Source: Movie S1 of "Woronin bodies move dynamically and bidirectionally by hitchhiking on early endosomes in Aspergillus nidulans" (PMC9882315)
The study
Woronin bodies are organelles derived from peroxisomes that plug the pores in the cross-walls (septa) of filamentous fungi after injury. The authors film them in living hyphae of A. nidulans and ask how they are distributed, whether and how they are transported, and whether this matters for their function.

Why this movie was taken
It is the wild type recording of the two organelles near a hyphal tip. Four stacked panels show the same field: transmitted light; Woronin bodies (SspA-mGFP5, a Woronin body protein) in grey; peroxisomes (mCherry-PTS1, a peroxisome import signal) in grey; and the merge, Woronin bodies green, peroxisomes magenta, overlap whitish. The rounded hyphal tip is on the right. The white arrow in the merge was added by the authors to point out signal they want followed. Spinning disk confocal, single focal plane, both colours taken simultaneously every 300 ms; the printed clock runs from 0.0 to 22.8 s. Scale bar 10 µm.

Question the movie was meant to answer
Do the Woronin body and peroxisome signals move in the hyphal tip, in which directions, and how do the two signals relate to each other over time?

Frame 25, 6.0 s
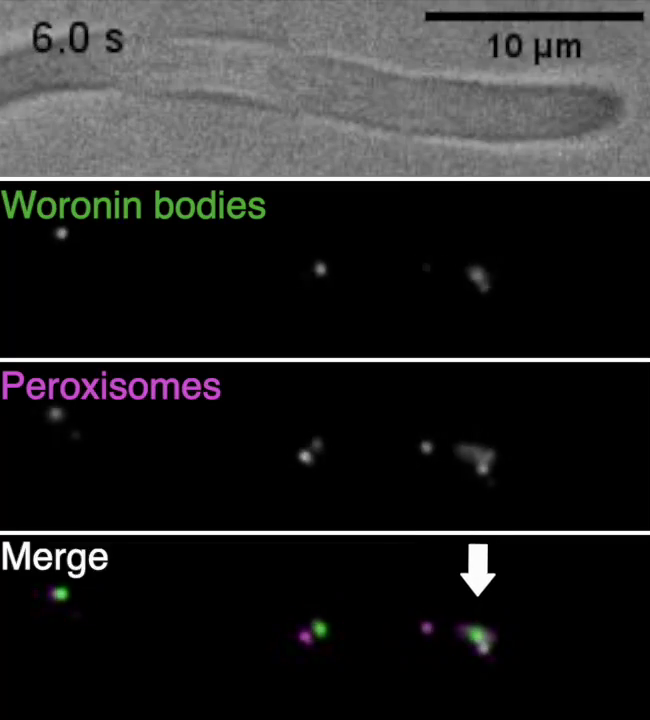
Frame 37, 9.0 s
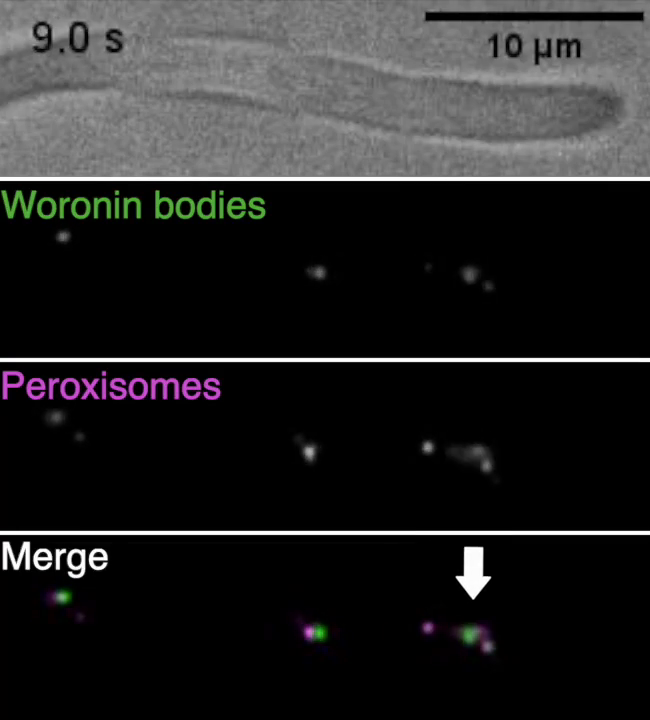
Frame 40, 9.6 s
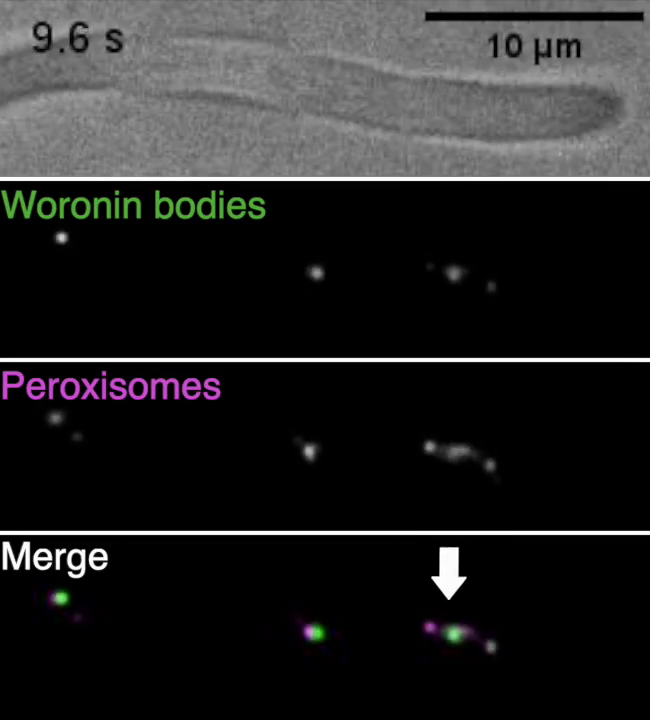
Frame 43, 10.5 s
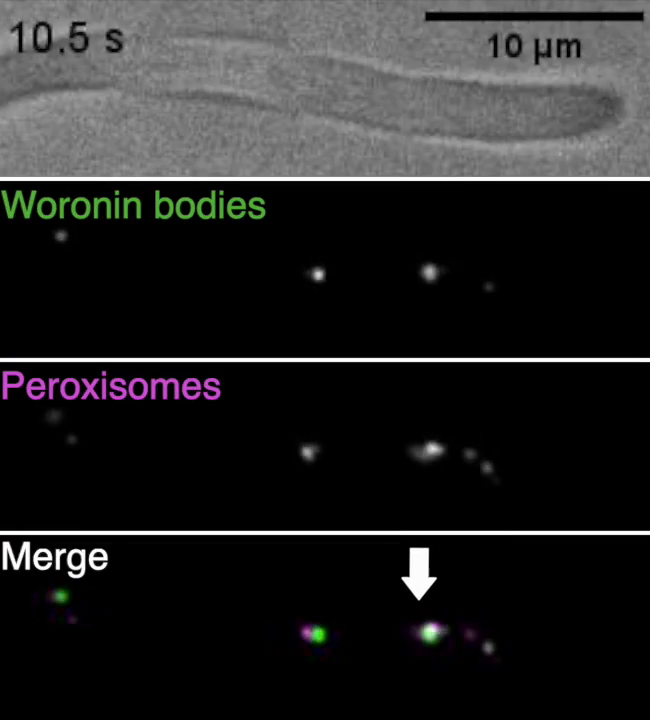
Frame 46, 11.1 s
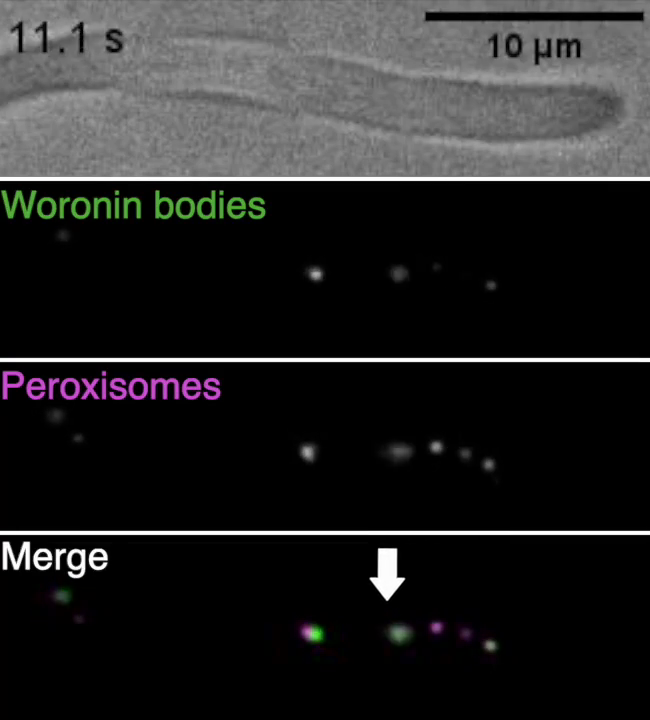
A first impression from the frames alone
The peroxisome end leads the Woronin body core after reversals in both directions. The frames show dim PTS1 signal extending up to about 1 µm ahead of the SspA core during rearward travel (9.0, 11.7-12.3 s). After the turn, a PTS1 lobe extends ahead of the core on the tipward side (16.2-17.4 s). Motion blur with simultaneous channels should smear both markers alike, so it does not predict a one-sided PTS1 lead that switches ends. Inference: force reaches the peroxisome membrane, or a carrier attached to it, and the dense core is towed inside or behind. The leading end would then have to be re-chosen at each reversal. The lead is not constant: near 11.1 s the extension is roughly equal on both sides. The alternative is that a soft peroxisome simply deforms around a core that is itself being pulled.

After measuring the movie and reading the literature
Peroxisome signal only sometimes leads the Woronin body
In one moving organelle pair a faint peroxisome lobe reaches ahead of the Woronin body for a few frames in each direction, but in the clear frames it leads in only 5 of 11, and the authors report no leading-or-trailing bias in their runs.

Two tests the claim needs cannot be run here: there is one arrowed object, not many runs, and no marker for endosome, motor or membrane. The test that can be run came out against a consistent lead: the peroxisome signal leads in 5 of 11 clean frames, trails in 2 and is level in 4.

Woronin bodies form inside peroxisomes, and in Aspergillus both travel by hitchhiking on endosomes. The first reader proposed that the peroxisome end goes first, the core is towed, and the front end is re-chosen at each reversal.

The raw sighting is partly right. After removing repeated frames and checking registration on double-labelled spots (0.05 µm or less), I tracked the core and measured peroxisome signal around it. A dim lobe does reach ahead at 11.7 s while moving rearward, and on the tipward side at 15.9-16.5 s, clear of other peroxisomes. The measure recovers a steady 0.37 µm offset at a stationary Woronin body, so it can see such offsets.

The stated pattern does not hold. At 11.1 and 11.4 s, equally fast, the signals are level. Just after the second turn, at 15.3 and 15.6 s, the peroxisome signal is behind; it then moves in front and is level again by 16.8 s. At 8.7-9.3 s a dim shoulder leads while more signal trails, though other spots overlap. Near the tip the lobe points rearward during slow rearward drift, but still does so at 7.5 s when the core moves tipward (tip spot close). Offset does not reliably follow velocity (r = 0.39, p = 0.23; 14% of circular shifts as large), and the lead vanishes at half-maximum. A constant camera delay is excluded. A weak intermittent bias is not.

The authors asked this directly: no obvious bias in leading or trailing, with the mean of 53 runs plotted. The plot is not stated to be oriented by direction. Supplementary figures S1-S3 and Figure 4 add no lead measurement.

By inference, a loose, multi-lobed peroxisome surrounds the core and changes shape and orientation in transit. Pulling from the front is plausible, since Ustilago endosomes lead while the peroxisome waves behind and mammalian peroxisomes can move protrusion first, but it is untested here. The pxdA deletion movie has no comparable run. What is new is only a frame-by-frame description of one object.

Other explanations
1. Peroxisome membrane or attached endosome is the pulled end, core towed, front re-chosen at each reversal: about 15%. For: the leading stretches; the paper's model (Fig. 4G) attaches the peroxisome/Woronin body to the endosome; in Ustilago the endosome leads. Against: trailing just after the second reversal and at 7.5 s; no reliable velocity dependence; no obvious bias reported by the authors. Untested: no endosome, motor or membrane marker in this movie. Hitchhiking can be true without this geometry.
2. Stationary PTS1 spots mistaken for the object's own lobe, as the whole account: about 5%. Affects 8.1-10.8 s, 17.4 s, the near-tip episode and the first run; cannot explain 11.7-12.0 or 15.9-16.5 s.
3. Channel delay or misregistration: under 5%. Simultaneous acquisition is stated; the delay needed runs from -97 to +99 ms between frames; fixed offset is 0.05 µm or less.
4. Soft peroxisome deforming around a pulled core: cannot be separated from the best explanation with these markers.

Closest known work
Nearest: PMC9882315 (source, opened). Same markers, organism and question; reports no leading/trailing bias, and PxdA changing from leading to following. What is left as new: only a frame-by-frame description of one object whose dim PTS1 lobe leads intermittently.
PMC5176036 (review, opened in keyword passages): in Ustilago kinesin-3 sits about 400 nm ahead of moving peroxisomes, endosomes lead, and the peroxisome 'waves' behind. Same: carrier in front of a flexible cargo. Differs: no Woronin body core.
PMC5888202 (opened in keyword passages): motor-linked pulling elongates mammalian peroxisomes; PEX11β peroxisomes occasionally move with the protrusion leading. Same: leading peroxisome protrusion. Differs: mammalian, overexpression, no core, no reversal test.

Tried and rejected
A consistent lead: 5 of 11 clean frames only. Velocity dependence: not significant, 14% of circular shifts as large. Constant channel delay: required delay changes sign. Fixed misregistration: 0.05 µm or less. Threshold: mean lead of 0.2-0.3 µm only in the rearward run and only at 10-20% of peak. Near-tip episode 3.6-8.1 s added on review: mixed, rear lobe during slow rearward drift but trailing at 7.5 s tipward. pxdA deletion movie: no suitable run. Tests that cannot be run here: direction-aligned profiles over many runs, and a marker for endosome, motor or peroxisome membrane.

